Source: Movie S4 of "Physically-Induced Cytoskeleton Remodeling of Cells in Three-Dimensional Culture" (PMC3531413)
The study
The authors grow chicken embryo fibroblasts for three days in ring-shaped 3D collagen tissue constructs, mount these on a motorised stretcher over a confocal microscope, and film how single cells behave when the tissue is stretched quickly and then held at fixed length.

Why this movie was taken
It is the time course of one of the two example cells in the paper's first figure. No drug treatment is mentioned for this cell. Red is mCherry-LifeAct, a reporter of F-actin; only 5–10% of cells were transfected, so most cells in the tissue are not visible. The stretch is along the vertical direction of the image. The local stretch is 5% or 10%; which one applies here is not stated. Single panel, 20X objective; frames are probably flattened confocal stacks. Stacks were taken every 5 min during a 30 min hold, the first about 2 min after stretch; whether frame 1 is before or after stretch is unsure. No clock or scale bar is seen in the frames supplied.

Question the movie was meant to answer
Do the cell's shape, its protrusions and its F-actin structures change with stretch and hold, and if so where and in which direction?

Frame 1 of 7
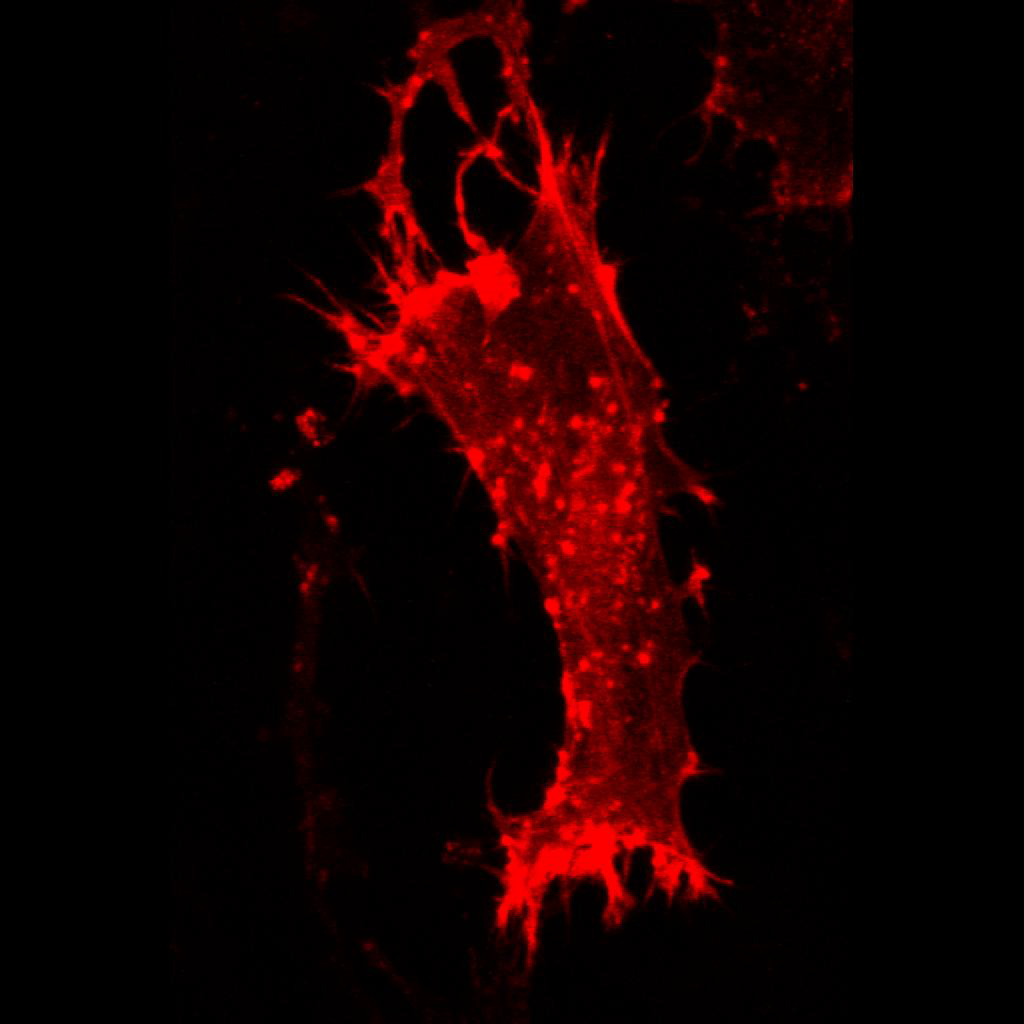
This is a chicken embryo fibroblast embedded in a collagen tissue it has helped to compact. Such cells grip matrix fibres through integrin adhesions and pull on them with actomyosin. At their ends, actin polymerisation pushes out protrusions that find new grip. A fast stretch loads the matrix, adhesions and actin network together, so holding the length fixed tests whether the cytoskeleton merely lengthens, or breaks down and rebuilds, and where.

The cell is already polarised, with its long axis roughly along the stretch direction. LifeAct reports the densest F-actin at the two ends. One end is blunt, with stubby, finger-like protrusions; the other divides into a shoulder bristling with thin spikes and a loop of slender, branched processes, probably wrapped around matrix or unlabelled neighbours. The sides curve inward between small attachment points, as expected of a cortex under tension. A bundle runs along one margin near the branched end, but the body shows only faint longitudinal fibres amid diffuse signal and many puncta. These may be actin patches, or mCherry accumulated in vesicles.

The cell therefore looks anchored and probably contractile. Because this frame may precede or follow the stretch, its sparse central fibres cannot yet be called a stretch effect.

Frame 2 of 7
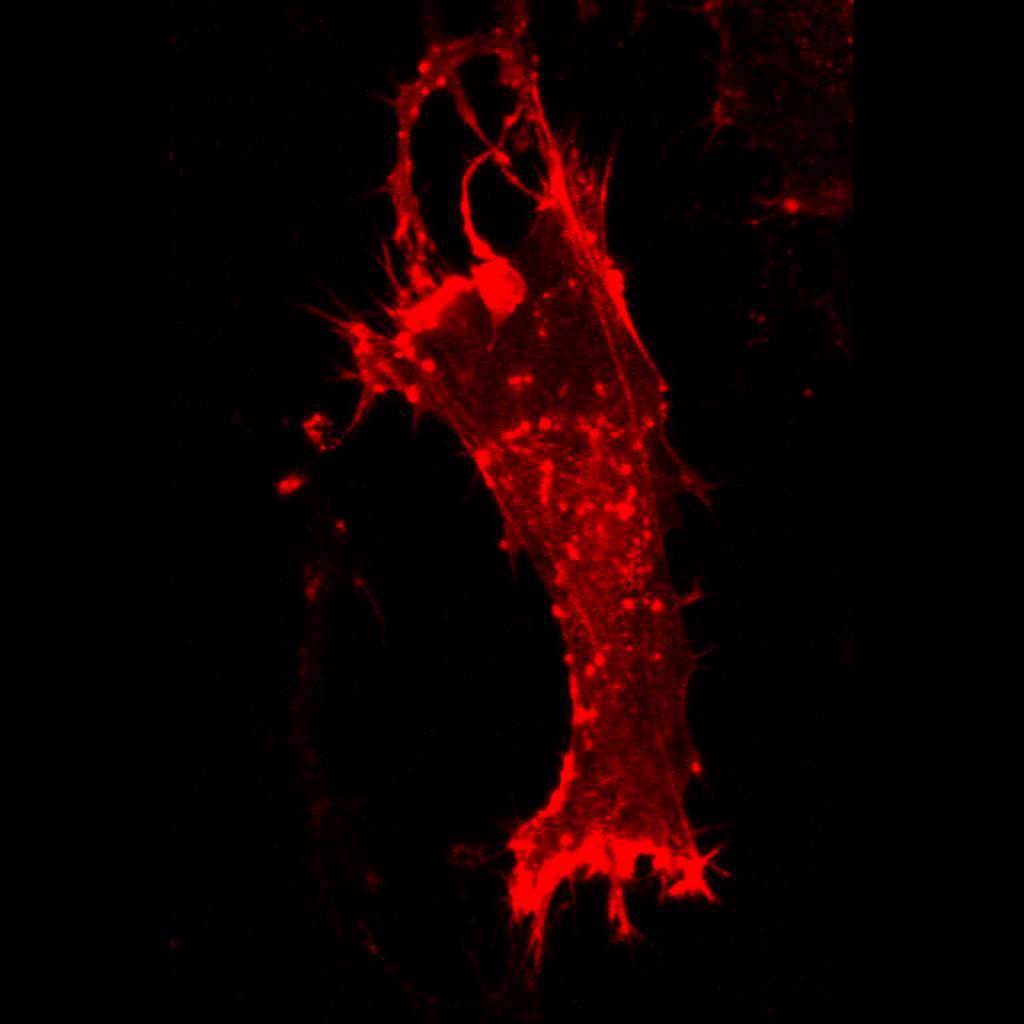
The fibroblast nearly holds its length while remodelling its edges. Landmarks in the cell and in the surrounding tissue do not separate along the stretch axis; they move together by about 0.6%, whereas a 5–10% stretch between these frames should have spread them visibly. Frame 1 was therefore probably already taken during the hold, and the slight shortening fits cells still pulling on their matrix, or slow relaxation of the tissue.

Several small lateral attachments shrink: actin-rich knobs along one flank become thin spikes or dots, and a hooked process at the blunt end's inner corner is lost, as if weaker side contacts were letting go. At the blunt end, F-actin gathers into a more continuous band, with a few fingers still pointing along the stretch axis and a star of fine spikes at the other corner. At the opposite end, the shoulder extends a thin process backward, and one limb of the loop becomes thinner and more beaded.

The marginal bundle persists, and faint fibres show more clearly near the shoulder. Diffuse LifeAct signal falls in the body, but the neighbouring labelled cell dims even more, so a change in imaging depth or settings is likelier than loss of cortical actin in this cell.

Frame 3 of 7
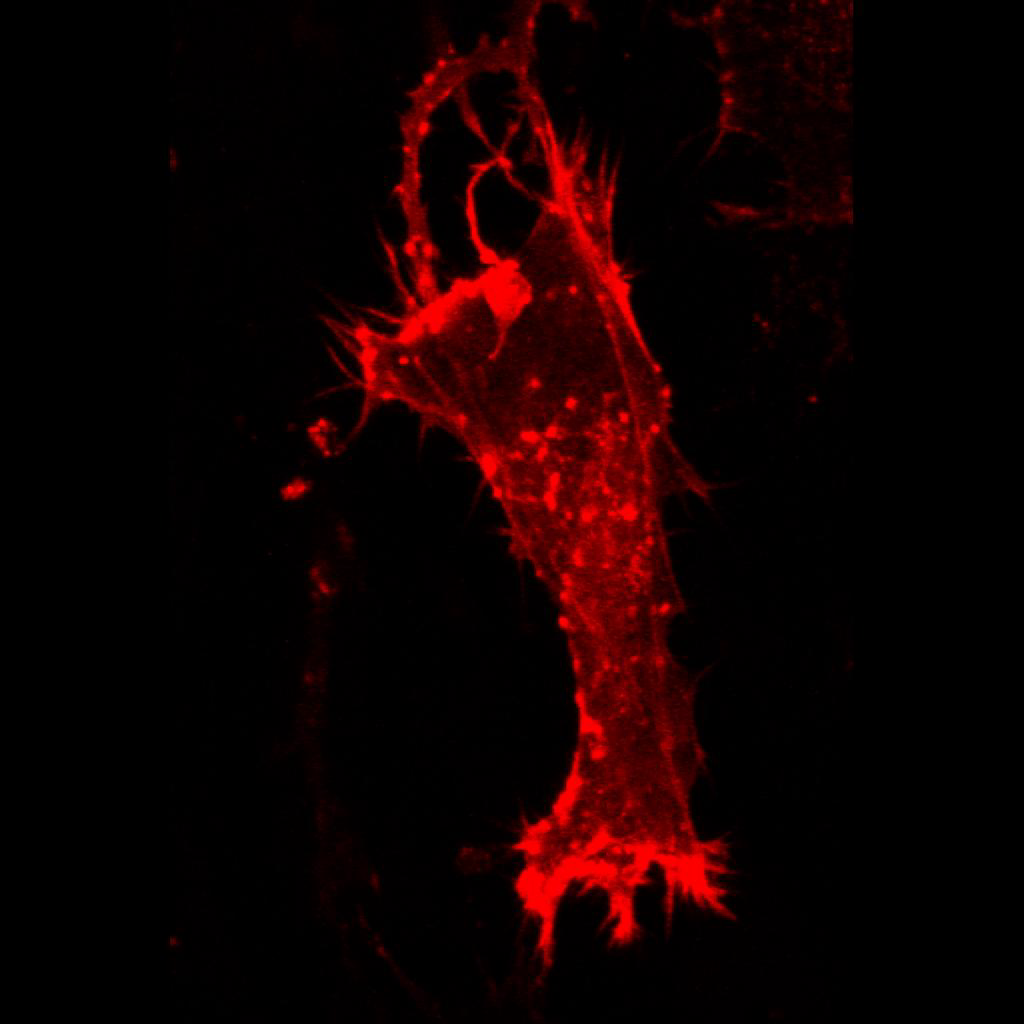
The fibroblast is now rebuilding actin mainly at its ends, while its body length stays nearly constant. At the blunt end, the main fingertips barely advance relative to nearby debris, but F-actin thickens around their bases and partly fills the gaps. The corner star broadens into a fan of spikes, many angled outward along the stretch axis. This suggests that existing protrusions hold their grip while new actin polymerises between and beside them.

At the other end, the shoulder's leading band becomes more continuous. The loop's beaded limb becomes smoother and fuller, so its earlier thinning was not a lasting retraction. The loop itself is closing, however: its far arch has moved about a fifth of the way toward the crossing of the inner strands since frame 1, and the strand tying that crossing to the body is thinner. The arch may be pulling in, or membrane may be spreading across the opening.

Along the flank, one spike disappears and the margin there draws inward, while a faint, thin sheet bulges out nearer the blunt end; side contacts are therefore turning over rather than only being lost. A longitudinal fibre beside this sheet is clearer, possibly from bundling or a focus change. The body's puncta rearrange, which fits mobile vesicles or short-lived actin patches.

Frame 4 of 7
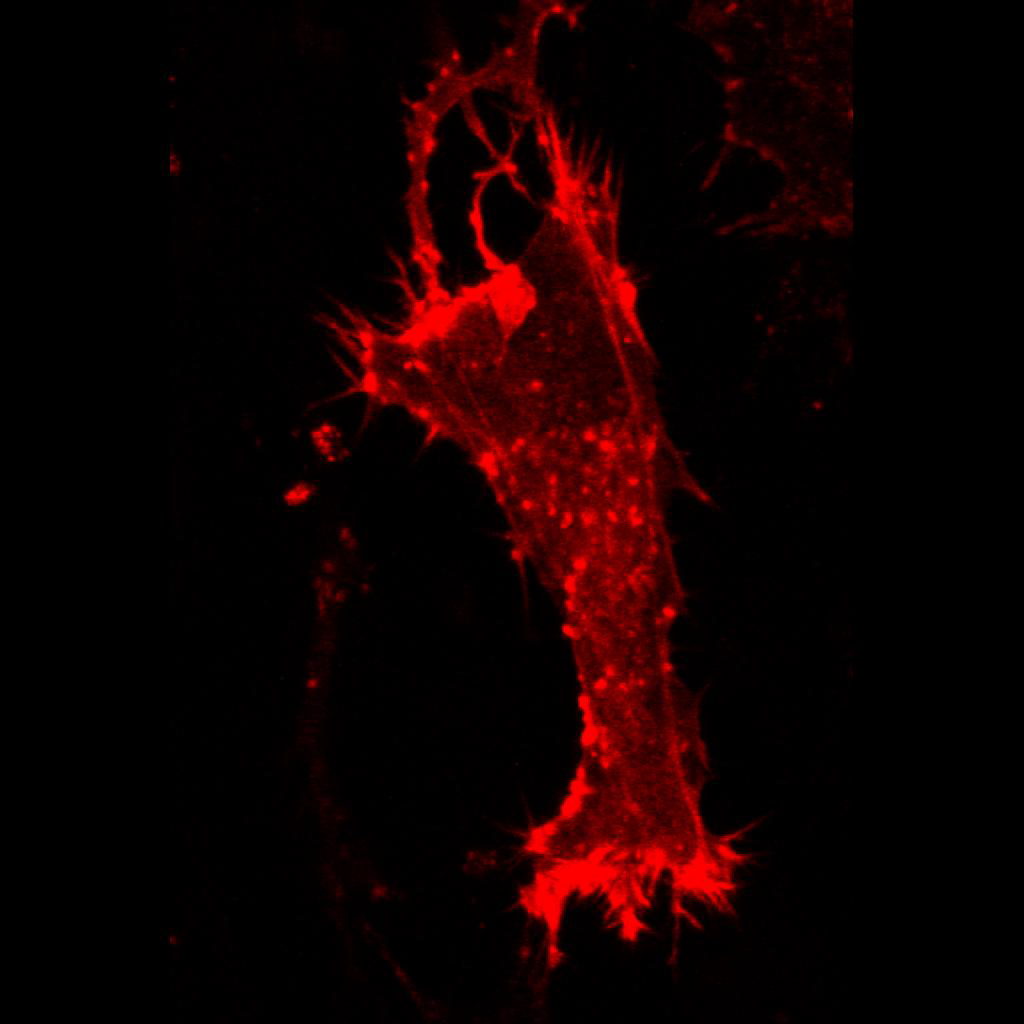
The fibroblast keeps building actin at its ends, now as arrays of fine spikes more than broad fingers. At the blunt end, the band between the older fingers fills with short spikes, most pointing along the stretch axis, and one thin process lengthens clearly beyond it. The main fingertips still hardly advance, so growth remains mostly infilling. This fits Arp2/3- or formin-driven polymerisation beside established grips, though neither is labelled. The corner fan also sends spikes sideways and backward, so its growth is not purely axial.

The longitudinal fibre along the flank is sharper and runs into that fan, and faint fibres show more clearly behind the shoulder. Actin may be bundling along lines of tension between anchored sites, although a focus shift could contribute.

At the branched end, the loop closes further and the strand between its inner crossing and the body fades again, so this tether is losing F-actin. Side contacts keep turning over: one flank grows a longer spike, while the shoulder's backward process shortens, so that extension was transient. The body's clumped puncta become more separate and scattered, favouring mobile vesicles or short-lived patches over fixed fragments of broken fibres.

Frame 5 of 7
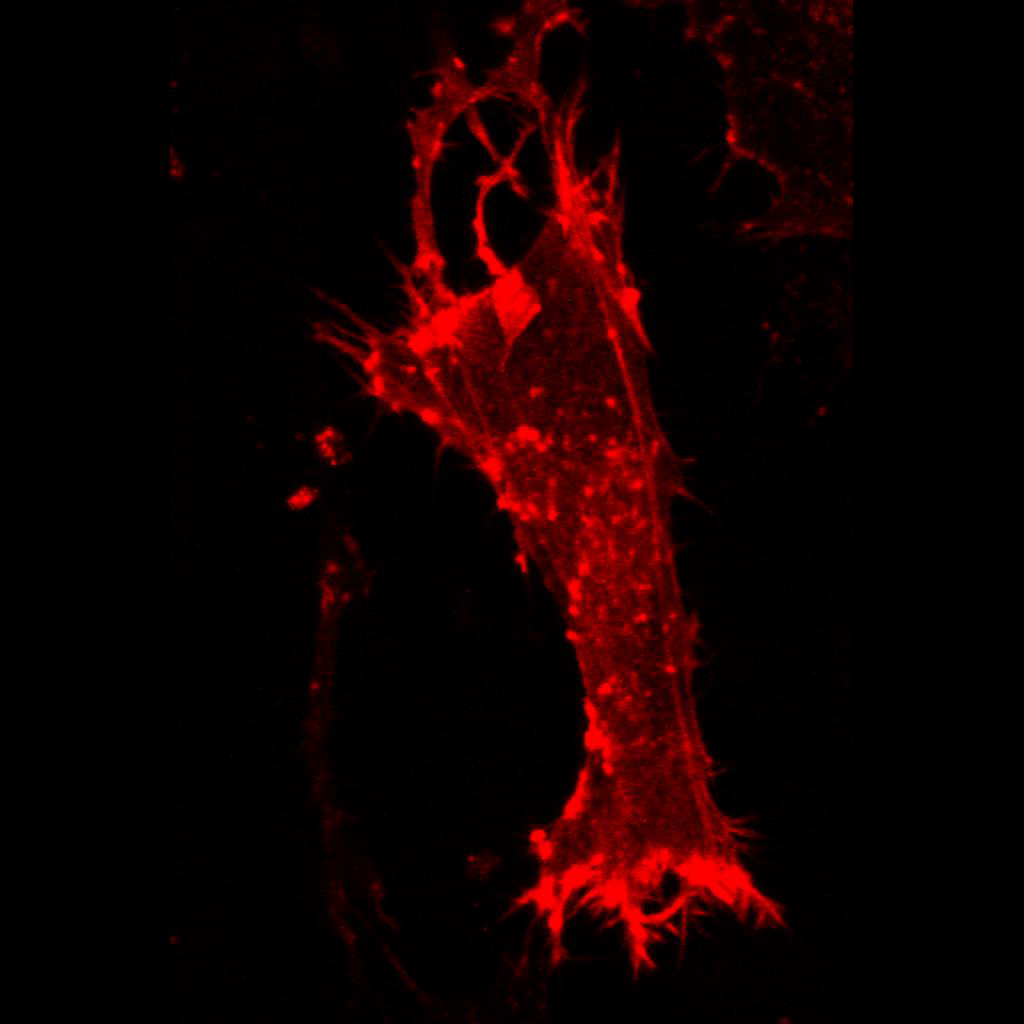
The fibroblast's blunt end now shifts from infilling to real outward extension. The central finger lengthens along the stretch axis, and the corner fan reorganises from a star of spikes into a broad wedge pointing outward and obliquely along that axis; both gains clearly exceed the small drift of nearby debris. One outer finger does not advance, so extension is local. The continuous F-actin band breaks into separate roots, and an actin-rich arch joins the central finger to the wedge around a small gap. Probably neighbouring protrusions are fusing, or curving around an unlabelled matrix fibre.

At the opposite end, the thinning strand inside the loop has parted, leaving a short stub on the crossing. The crossing hardly shifts, so the strand probably carried little load by then. Spikes beside the loop meanwhile reach further along the axis, from a denser base.

Side contacts weaken: flank spikes shorten and the thin sheet shrinks to small ruffles, leaving a smoother margin where two roughly parallel fibres now run toward the wedge. This fits bundling of actin under tension between end anchors, though a focus shift could help reveal them.

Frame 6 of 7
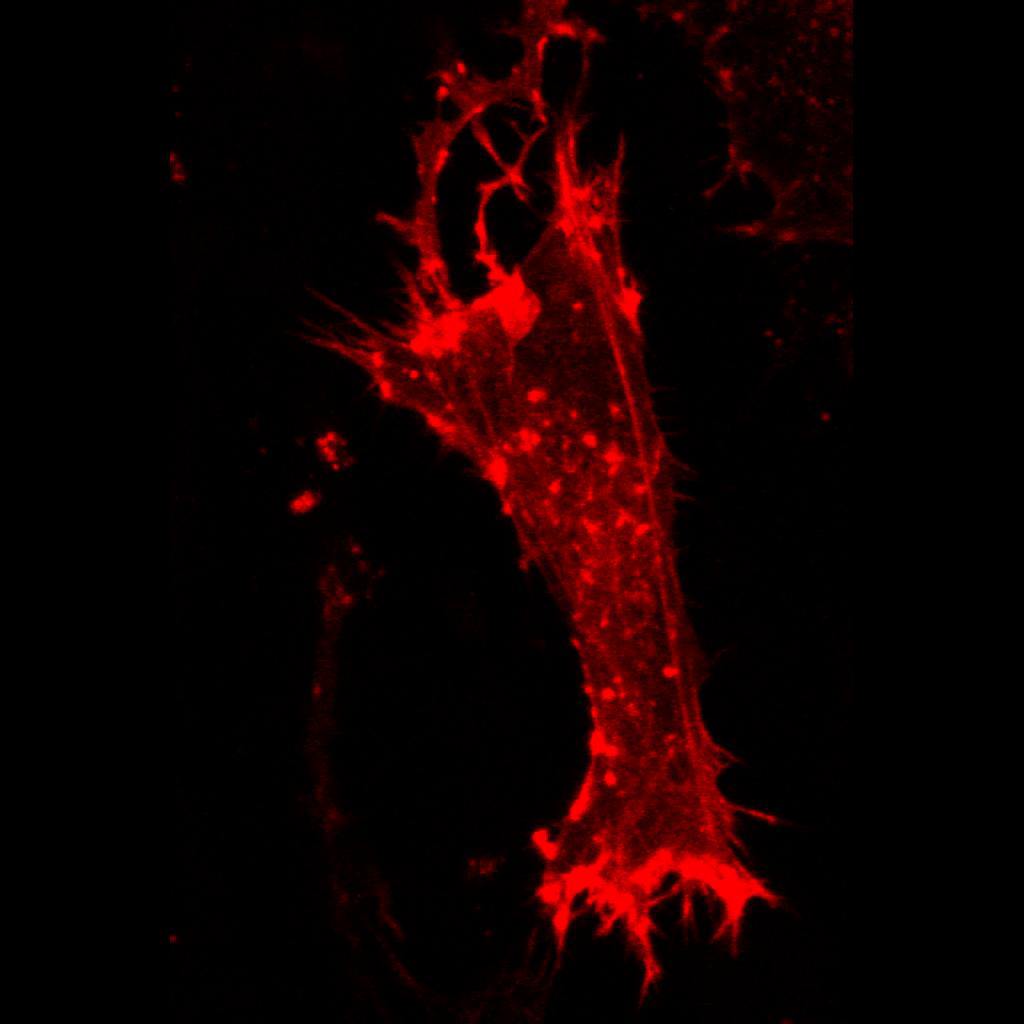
The fibroblast keeps extending along the stretch axis but reshapes its grip at the blunt end. The central finger lengthens again, well beyond the drift of nearby debris, and a stout new finger grows from the wedge almost parallel to the stretch, while the wedge's oblique tip pulls back slightly. The outer finger on the far side retreats. The arch thins and the gap opens, leaving a curved F-actin band between the two fingers. A tensed edge hung between two anchors would look like this, though adhesions are unlabelled.

At the opposite end, an axial spike now seems to meet the loop's far branch, while the parted inner strand does not re-form. Growth is not purely axial: the loop's limb gains a side branch, and a long sideways spike appears on the flank beside the wedge.

The paired flank fibres are sharper along much of the body, strengthening the case for bundling between end anchors, though focus could contribute. A faint sheet still lies outside them.

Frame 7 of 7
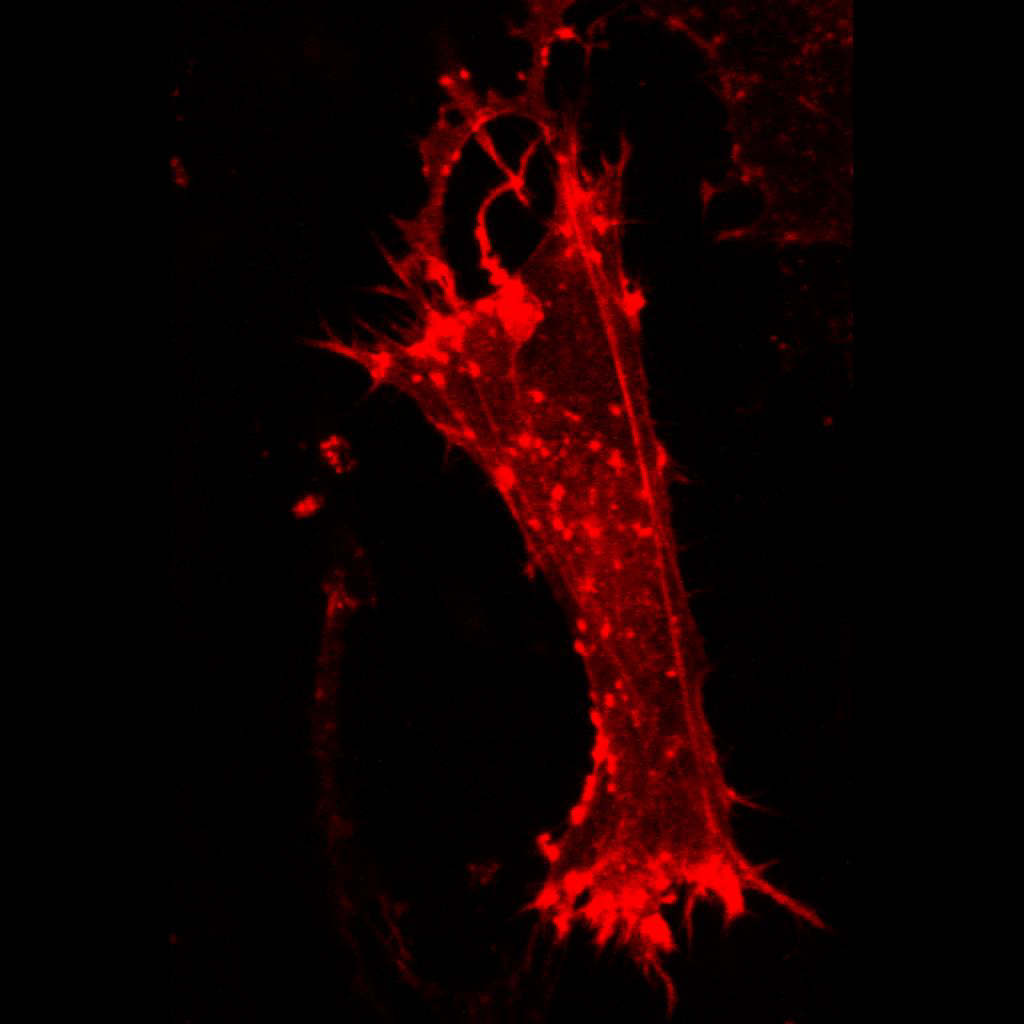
The fibroblast is still exploring at its blunt end while its long flank bundle strengthens. The wedge's axial finger shortens into a hooked stump, so that extension was transient, while a long process shoots out obliquely beside it, far beyond tissue drift. The central finger swells into an actin-dense knob with a thin, curved process at its tip, but reaches hardly any further along the axis. The curved band between them breaks up and clumps partly fill the gap, which weakens my reading of a stable, tensed edge.

At the opposite end, the apparent link to the loop's far branch has faded, while a thin arch now closes the loop against the axial spikes. The inner limb straightens its kink into a smooth curve, perhaps under tension.

The paired fibres now run almost end to end, joining the spikes to the wedge, so bundling is the most consistent trend. Over the hold, the cell reinforces this axis and remodels its ends, yet its body and the surrounding tissue together shorten by about 3% along the stretch axis. That suggests continued pulling on the matrix or slow tissue relaxation, not elongation. An unstretched cell from the same study shows similar shortening and protrusion turnover, so stretch cannot be called the cause of either.

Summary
Chicken fibroblasts hold a collagen tissue under tension by coupling actomyosin to matrix adhesions, while actin polymerisation at their ends tests for new grip. Seven frames at 5 min intervals span about 30 min. I place frame 1 about 2 min after stretch, because no 5–10% separation of cell or tissue landmarks follows it.

Instead, cell body and surrounding tissue shorten together by about 3% along the stretch axis over the hold, which fits continued pulling or slow relaxation. From about 2 to 12 min, this fibroblast loses or remakes small side contacts, while F-actin thickens between the fingers of its blunt end. By about 17 min, that end bristles with fine spikes. From about 22 to 27 min, the central finger and a corner wedge extend, partly along the stretch axis. By about 32 min, the wedge's axial finger has shortened, and a longer process has grown obliquely. The outer finger on the other side retreats, mostly after about 17 min.

At the branched end, one inner strand of the loop thins from frame 2 and has parted by about 22 min, while the loop's opening shrinks by over a third. Meanwhile, paired fibres along one flank become steadily more continuous until they run almost end to end, probably by bundling between anchors.

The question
The movie answers partly. During the hold, overall cell shape changes little and the body shortens slightly. Protrusions change most at the blunt end: infilling in frames 3–4, more axial extension in frames 5–6, and a largely oblique process in frame 7, while the opposite outer finger retreats. Growth is therefore not purely axial. F-actin becomes more clearly aligned in the flank fibres, which run roughly along the stretch axis (compare frames 1, 4, 6 and 7), although focus could contribute. In other 3D tissues, step changes in length have been linked to actin depolymerisation followed by reinforcement (PMC7203149); these fibres would fit the second phase.

The immediate effect of stretch is not answered, because no clear pre-stretch frame exists. An unstretched cell filmed in the same study also extends and retracts processes in all directions, and its tissue shortens similarly. In a single cell that is already aligned, neither the changes nor their direction can be attributed to stretch.

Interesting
First, a dense F-actin knob at the base of the loop's inner limb persists in every frame, its area varying by only about a tenth, while nearby spikes turn over. It could be a strong adhesion, a ruffle held against a fibre, or one of the F-actin accumulations that the study calls reservoirs. I am confident it persists, but unsure what it is. Paxillin labelling with collagen reflection imaging, plus photobleaching of the actin, would separate a stable anchor from a rapidly renewed structure.

Second, the two flanks differ: the concave flank carries rows of puncta, with only short fibres near the shoulder, while the other gains continuous fibres. Tension may be unevenly shared, or the puncta may be small contacts or vesicles. Confidence is moderate. Laser-cutting each flank would compare tension; adhesion and endosome markers would identify the puncta.

Third, the blunt end retreats at one corner while extending at the other, by similar distances relative to nearby debris, suggesting it is redirecting its grip. Confidence is moderate, because the end points are few. Longer imaging with fibre tracking and more unstretched cells could test this.

